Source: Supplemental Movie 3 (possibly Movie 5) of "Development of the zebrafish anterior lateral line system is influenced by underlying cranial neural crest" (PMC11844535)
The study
The authors film the anterior lateral line (sensory organs called neuromasts, and their nerves) forming in the head of living zebrafish embryos, and test whether cranial neural crest cells play a part by killing them with nitroreductase and the prodrug nifurpirinol (NIF).

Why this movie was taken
Light-sheet (SPIM) time-lapse of the head of a Tg(sox10:NTRmCherry;cldnB:GFP) embryo, anaesthetised in agarose, lateral view, anterior to the left. Only cldnB:GFP is shown (white); it labels membranes of lateral line cells, other placode-derived cells and epithelia. The neural crest channel is not shown. Maximum projections, one volume every 10 min, from 33 hours post fertilization (hpf). No clock or scale bar visible. Unsure: the caption describes a specimen without NIF, to 52 hpf; the 140 frames fit better the matching movie of a NIF-treated specimen, to 55 hpf. Treatment and end time are therefore uncertain.

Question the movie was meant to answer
How do the lateral line primordia around the eye move and change shape, and where and when do neuromasts appear?

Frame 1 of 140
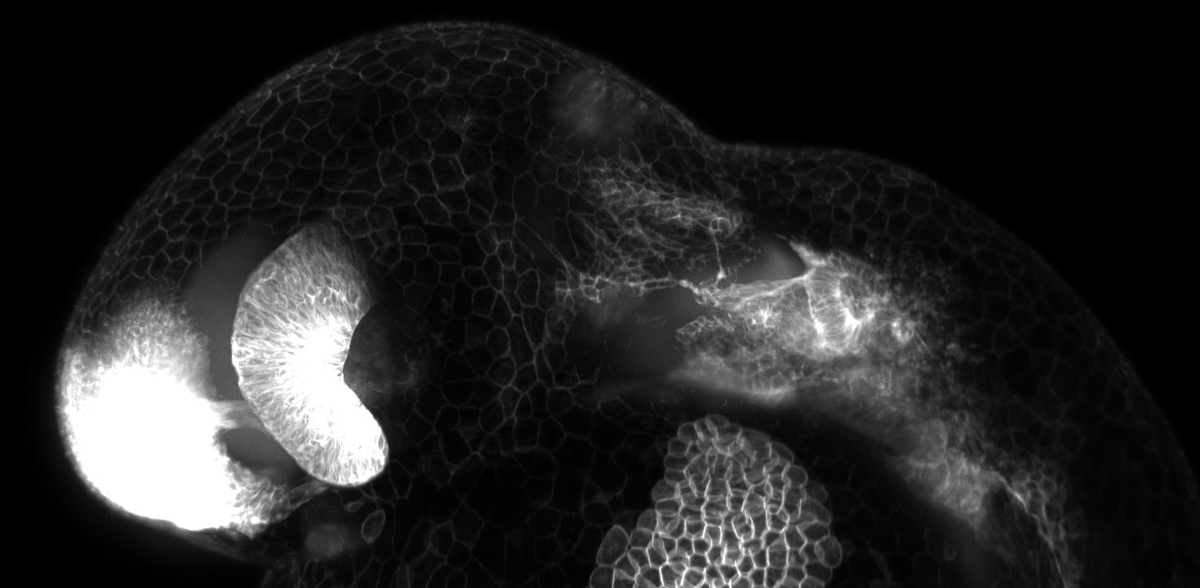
The anterior lateral line is starting to build its sensory map of the head. Its primordia arise from placodes in front of the ear. In zebrafish generally, they extend over and under the eye as supraorbital and infraorbital streams, while cells gather into rosettes that mature into neuromasts, clusters of hair cells and support cells that sense water flow; sensory axons grow with them. Neural crest cells share this territory, and the study asks whether the primordia need them. They are not shown here, but the companion recording of this same embryo already shows sox10 cells as scattered rounded clumps and debris, where an untreated companion has continuous streams. This is almost certainly the NIF-treated specimen.

At 33 hpf the system looks early. CldnB:GFP outlines the otic region, a compact group of elongated cells with a short bright spike on its dorsal side, and a thin cellular strand reaches forward toward the eye, probably a primordium's leading part. A looser mesh lies dorsal to it, its identity less certain. I see no clear neuromast rosettes around the eye and no stream below it; in the untreated companion the infraorbital stream already runs under the eye in its first frame.

Elsewhere, radially elongated neuroepithelial cells form a crescent, probably the nasal retina, beside an intensely labelled forebrain and olfactory region whose saturation could hide nearby lateral line cells. Skin cells form a faint polygonal sheet over the head, and the large rounded cells ventrally are probably hatching gland.

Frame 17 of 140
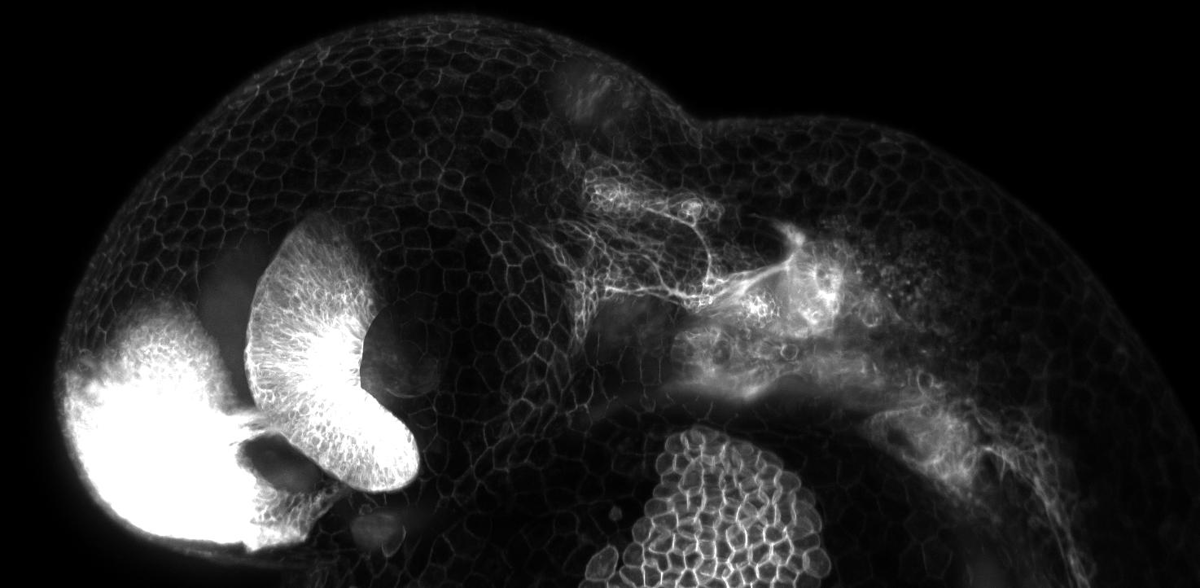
Over about 2 h 40 min, the probable anterior lateral line tissue reorganises more than it advances. The leading end of the strand barely moves forward; it spreads into a branching fan up and down behind the eye, as expected if cells are starting to sort toward supraorbital and infraorbital routes, though overlying skin outlines blur its edges. Dorsally, the loose mesh tightens into a brighter band of small cells with a compact cluster at its rear, which a lengthening thin link joins to the strand's base. This strengthens the case that the mesh belongs to the lateral line. The link could be stretched cells or a nerve branch; cldnB:GFP alone cannot settle that.

Such condensation probably reflects stronger cell-cell adhesion and apical constriction, which precede rosettes in the posterior lateral line. The small bright cluster in front of the ear may be an early rosette, but I would not yet call any neuromast. Meanwhile the retina's ventral limb extends backward below the lens, consistent with eye growth and rotation.

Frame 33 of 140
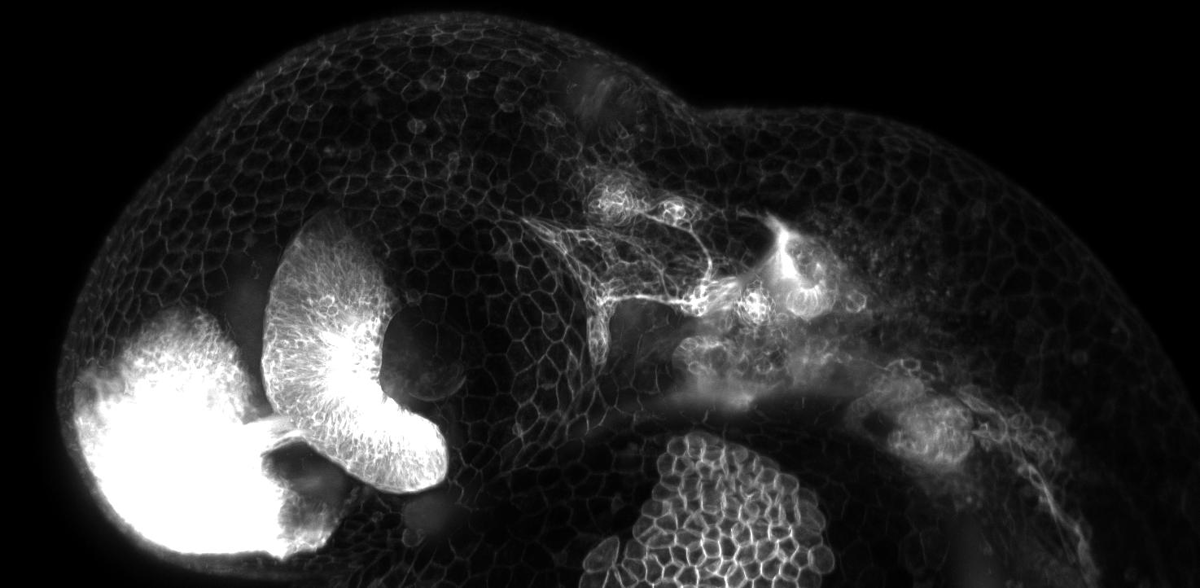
Around 38 hpf, the probable lateral line tissue is separating into compact organ-like clusters and better-defined migratory streams. In front of the ear, cells have drawn together into a well-defined rosette, a ball of small polygonal cells around bright foci. Dorsally, the band of small cells resolves into two clusters; the smaller rear one already shows curved cells wrapped around a bright centre. This fits rosettes forming as cell apices draw together, though cldnB:GFP does not show hair cells or confirm mature neuromasts.

Behind the eye, the fan condenses progressively into an upper limb reaching forward along the eye's rim and a compact lower finger, probably the supraorbital and infraorbital primordia. The cord joining them to their base narrows, suggesting that cells are leaving it or that it is being stretched.

The ear itself contracts while the spike on its dorsal side thickens. The sox10 promoter is active in zebrafish otic epithelium (PMC2601039), so the prodrug may be killing ear cells directly, although arrested growth could look similar.

Net travel is modest. The eye and forebrain also shift toward the ear, probably as the head straightens, so the retinal displacement I credited to growth and rotation may be partly this movement.

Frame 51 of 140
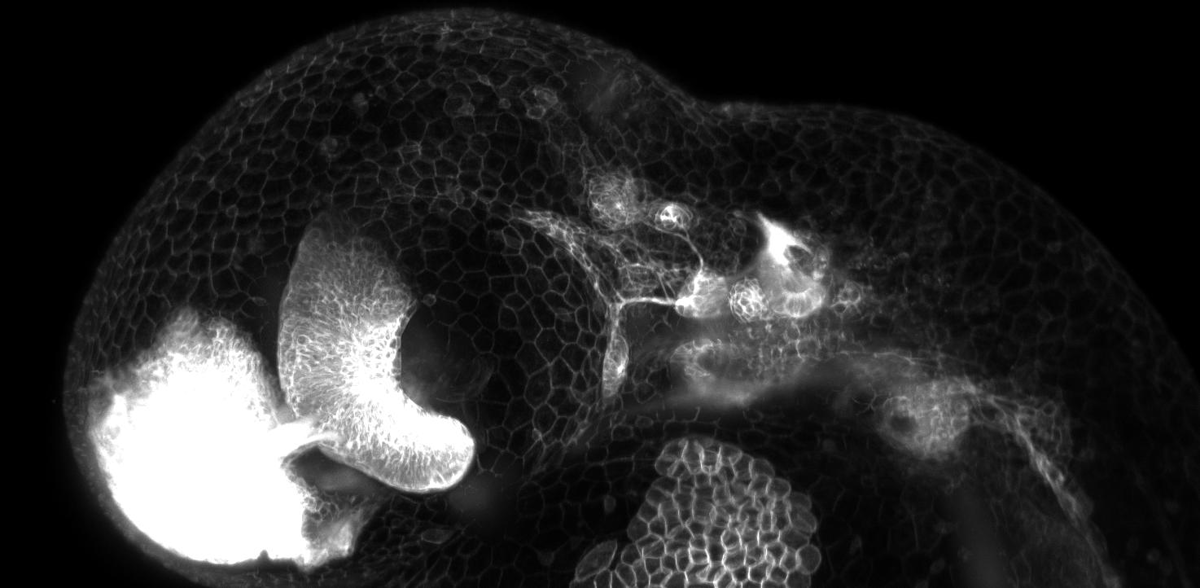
Between about 38 and 41 hpf, the probable lateral line tissue shifts further from spreading to building discrete organs. The rear dorsal cluster tightens its concentric cells around a bright centre, and the rosette in front of the ear keeps its size and regular cell pattern. Both look like young neuromasts, with cell apices probably gathered at the centre, although hair cells remain unproven. The front dorsal cluster becomes rounder but less sharply focused.

Behind the eye, the lower finger, probably infraorbital, lengthens ventrally and swells into a teardrop on a narrow neck, suggesting that cells are collecting near its tip. The upper, probably supraorbital, tip holds its place while the eye moves toward the ear, so relative to the eye it gains a little ground.

The cord and the dorsal link persist as thin lines converging on a compact mass that may be the ganglion. This makes nerve branches more plausible, but stretched cells remain possible. Retina and forebrain shift together, supporting head straightening, but the retina's ventral limb moves back about twice as far as its nasal edge, so eye growth or rotation contributes too.

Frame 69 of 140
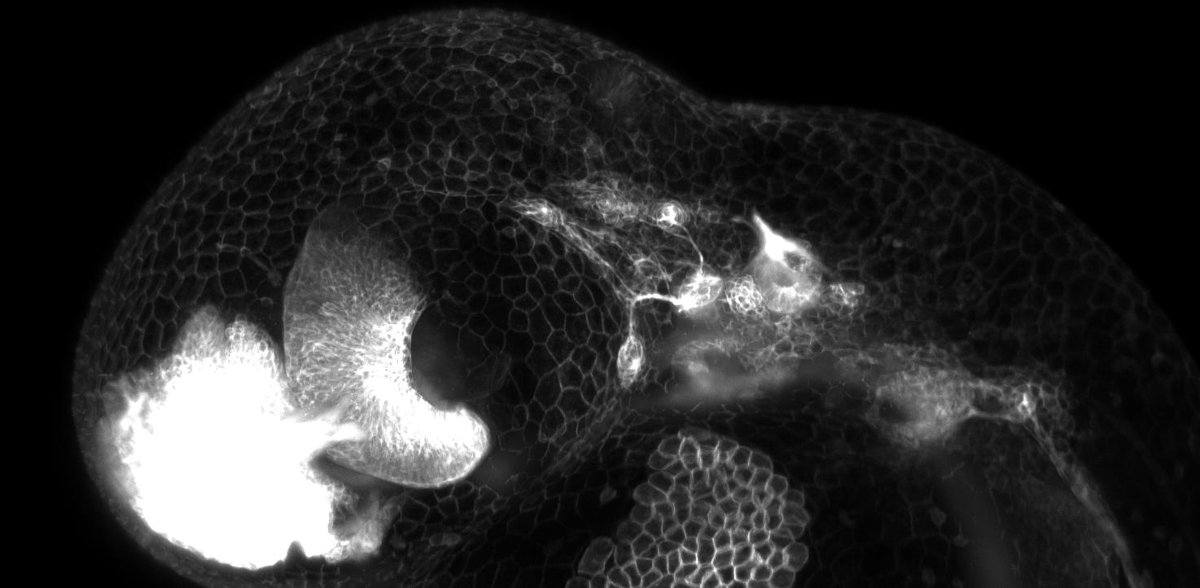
Between about 41 and 44 hpf, the probable lateral line tissue condenses while making little forward progress. The lower finger, probably infraorbital, shortens into a compact oval on a thread-like neck, which supports cells gathering near its tip, possibly toward an organ. It does not extend further ventrally. The finger shifts toward the ear along with the eye and forebrain, and the cord to the presumed ganglion shortens, so continued head straightening probably carries it.

The upper, probably supraorbital, tip gains a brighter membrane focus, perhaps the start of apical clustering, but barely advances.

Dorsally, the clusters diverge. The rear one contracts around its bright centre, while the front one flattens into a loose elongated band, so my reading of it as rounding into an organ weakens. It may be spreading, or tilting as the head changes shape. The rosette in front of the ear persists, and a small cell cluster just behind the ear sharpens, a possible further organ. The spike over the ear extends a second arm backward. A thin curved process also becomes visible between the forebrain and the upper eye. Nothing in this channel shows hair cells.

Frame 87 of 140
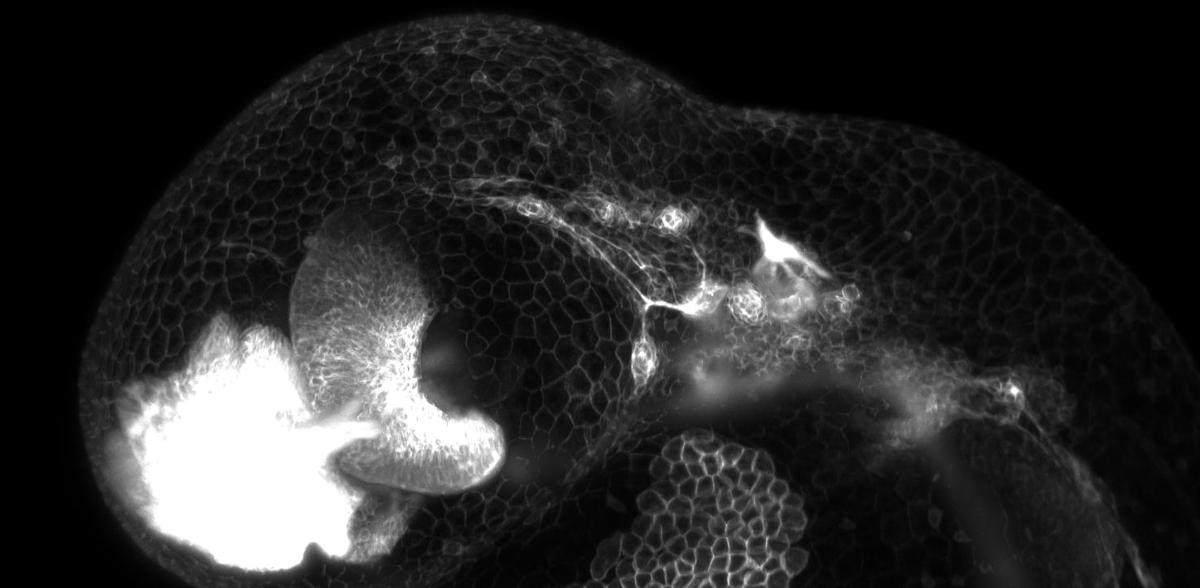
Between about 44 and 47 hpf, the probable supraorbital tissue makes an organ and sends two strands forward over the eye. The bright focus at the stream's former tip resolves into a ring of cells around a centre, probably a young neuromast. The upper strand comes from elsewhere: elongated cells stretch out of the front dorsal cluster early in the interval, pass above the ring and keep advancing steadily. Later a thinner strand extends forward from the front of the ring itself. Two neighbouring groups therefore both appear to supply migrating cells.

The front dorsal cluster stays linked to its strand and now contains a compact rosette, so the loose band I described was probably cells leaving forward while those behind assembled an organ. With the ring and the rear cluster, three rosettes now lie in a row.

The probable infraorbital finger stays a compact oval with clearer cell outlines and does not extend. Its slight shift earward with the eye fits passive carriage. The rosette in front of the ear enlarges, and the cluster behind it becomes more ring-like, supporting organ formation there too. Hair cells remain undemonstrated.

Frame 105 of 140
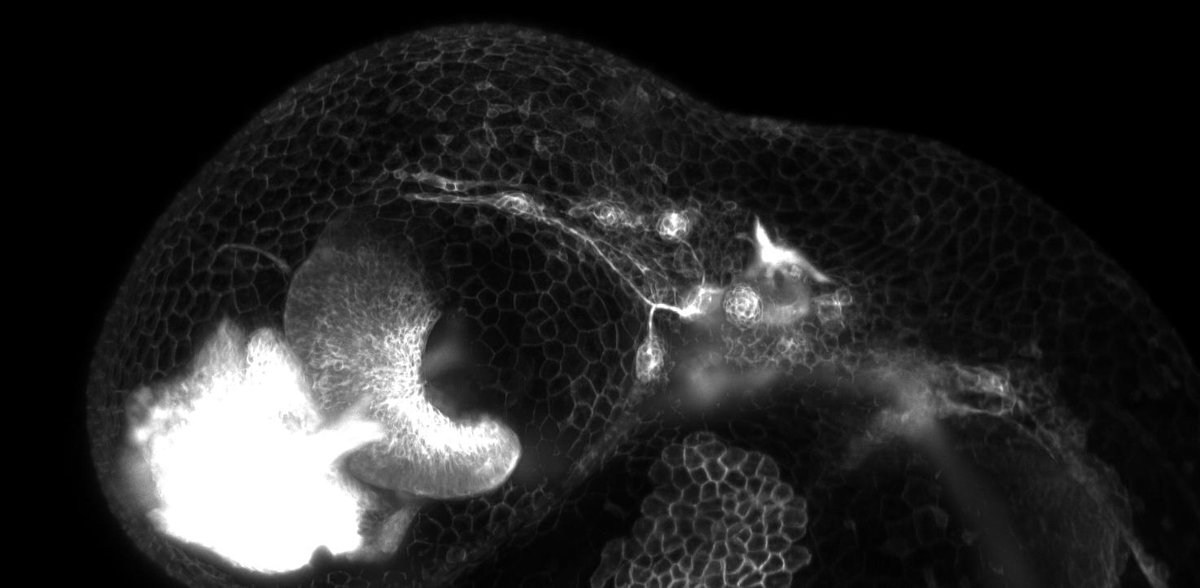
Between about 47 and 50 hpf, the two probable supraorbital strands advance over the eye while the other organs mostly consolidate. Both tips move forward past the nearly stationary upper retina, so this looks like migration rather than carriage by head straightening. Most of the gain comes before about 49.5 hpf, after which the tips slow.

The upper strand contains a small elongated cell cluster, perhaps material for another organ, though no rosette is clear. A faint line still links it backward above the ring to the front dorsal cluster. The lower strand is thinner and appears continuous through the ring toward the cord, so it could be migrating cells or an axon-bearing branch.

The ring itself elongates and drifts forward, widening its gap from the dorsal clusters behind. It is therefore not simply left in place, and may be pulled by the strand ahead of it.

The probable infraorbital oval stays compact without extending, and the rosette in front of the ear becomes rounder and sharper, consistent with continued neuromast maturation.

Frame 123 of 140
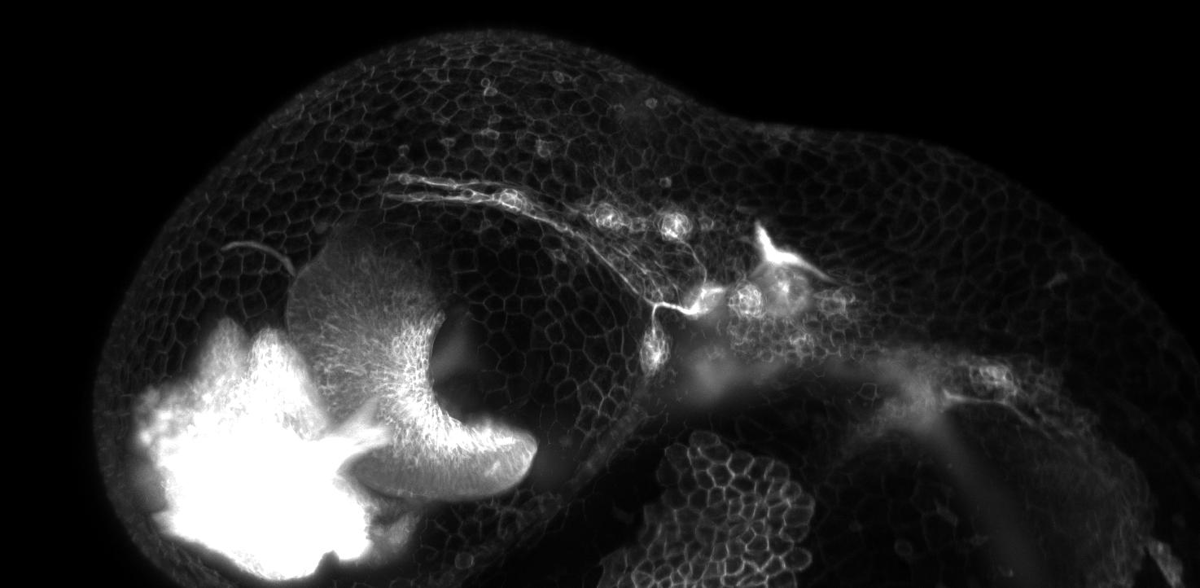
Between about 50 and 53 hpf, the probable supraorbital strands slow and thin while the organs hold their positions. Their tips gain only a little ground over the upper retina. The small cell cluster in the upper strand flattens into a slender line instead of forming a rosette, so my suggestion that it was material for another organ weakens; its cells may have spread along the strand. The ring stays attached to the lower strand and barely moves.

Behind it, the front dorsal organ becomes rounder and the rear one opens into a broader ring, consistent with maturing neuromasts. The probable infraorbital organ remains compact on its thin neck, with no extension below the eye. The rosette in front of the ear persists but now abuts the shrunken ear, so its blurring need not mean loss. Well behind the ear, a cell group that has carried a bright focus since about 44 hpf now shows a clearer ring above a thin strand, possibly another neuromast.

The retina's ventral limb extends backward more than its nasal edge shifts, supporting genuine eye growth or rotation beyond head straightening.

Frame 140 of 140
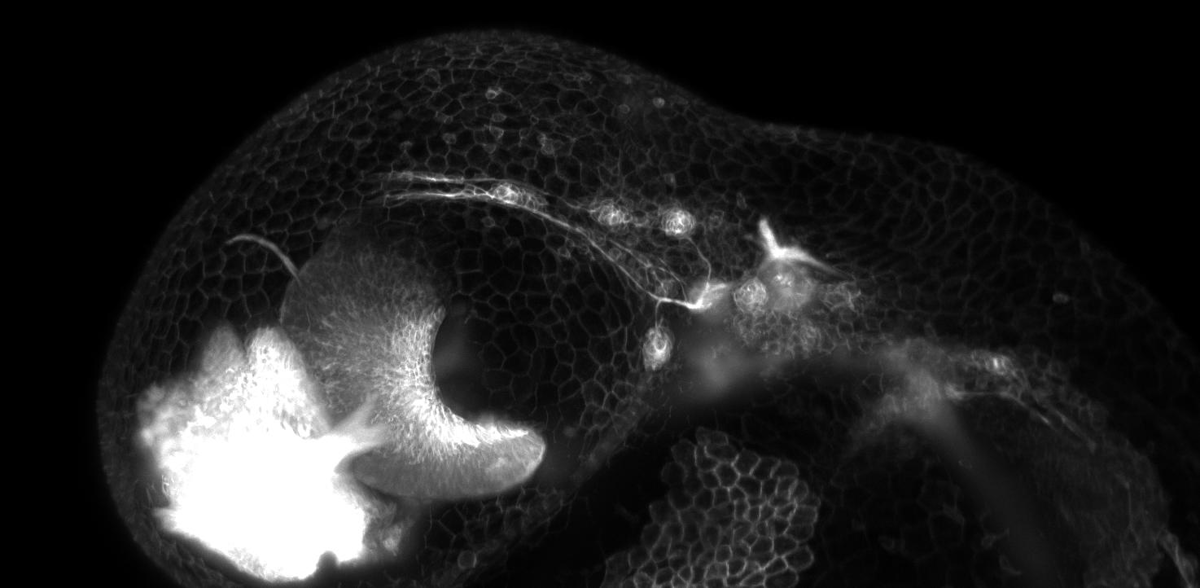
Between about 53 and 56 hpf, the probable lateral line system matures in place with little further migration. The infraorbital organ changes most: its tapered oval becomes rounder, and its bright inner membrane focus opens into a small ring around a darker centre. This strengthens its identity as a neuromast whose cells are organising around an apical centre, though hair cells remain unproven.

The supraorbital strands reach slightly farther forward at most, so active advance is small. The ring stays attached to the lower strand, the upper one can still be traced back toward the front dorsal organ, and the two dorsal organs hold their spacing. The rosette in front of the ear persists. The ring well behind the ear becomes less distinct, weakening that assignment.

The infraorbital stream still has not extended below the eye. In the untreated companion embryo it already lies there in the first frame and later carries a neuromast beneath the eye, so this is a real difference between specimens. It fits the loss of neural crest seen in this embryo's companion channel, but general delay or damage to the ear, where the sox10 promoter is also active (PMC2601039), could contribute. The retina's ventral limb continues lengthening backward.

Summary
The anterior lateral line builds sensory organs by sending out placode-derived streams while local groups of cells draw together into rosettes, which generally mature into neuromasts. The companion neural crest channel of this embryo shows sox10 cells broken into clumps from the start, so it is almost certainly the NIF-treated specimen. At 33 hpf the probable lateral line tissue is a thin strand behind the eye and a loose dorsal mesh. By about 38 hpf a rosette stands in front of the ear, the mesh has condensed into two clusters, and the strand has split into probable supraorbital and infraorbital limbs on a narrow cord. From about 44 to 49.5 hpf two strands make the main advance over the eye, the upper from the front dorsal cluster and the lower from a new ring at the supraorbital tip; the front dorsal cluster also forms a rosette. The infraorbital limb instead shortens into a stalked oval that opens into a ring by 56 hpf. The thin cord and links converge on a probable ganglion and may carry axons. Head straightening and eye growth or rotation account for part of the apparent movement.

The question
The movie answers this largely, without confirming hair cells. The supraorbital primordium fans out behind the eye (frame 33) and gains a bright focus (69). Two strands then extend forward (87 to 100) and gain little more by frame 140. The infraorbital primordium compacts behind the eye and never extends below it, whereas in the untreated companion it runs under the eye from the first frame. Probable neuromasts appear in front of the ear by about 38 hpf (frame 33), rear-dorsally by about 41 hpf (51), above the eye and front-dorsally by 47 hpf (87), and at the infraorbital tip by 56 hpf (140). The contrast supports a need for neural crest, but one embryo of each kind cannot exclude delay or damage to other sox10-expressing tissue.

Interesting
First, the infraorbital tissue makes a ring without extending further (frames 69 to 140), so organ assembly may not require continued migration. I am confident of the stall, less so of neuromast identity. A hair cell reporter and more NIF-treated and untreated siblings would test both.

Second, the ear contracts while a bright dorsal spike, already present in frame 1, thickens by frame 33 and gains a second arm by frame 69. The untreated companion keeps a large oval ear. The sox10 promoter is active in otic epithelium (PMC2601039), so nitroreductase may kill ear cells directly. The spike could be a collapsed otic wall or the endolymphatic sac, which normally evaginates dorsally from 36 hpf (PMC6008045); its presence at 33 hpf makes a sac alone less likely. A death marker, NIF given to embryos without nitroreductase, and reslices with an endolymphatic marker would help. The shrinkage is clear, its cause moderately likely.

Third, a thin curved process appears between the forebrain and upper eye by frame 69 and thickens to frame 140. A similar one forms in the untreated companion, so it is probably not an effect of crest loss. It could be an axon bundle, or the opposite side's supraorbital strand seen through the projection; checking its depth in the original stacks and adding an axon reporter would distinguish these.

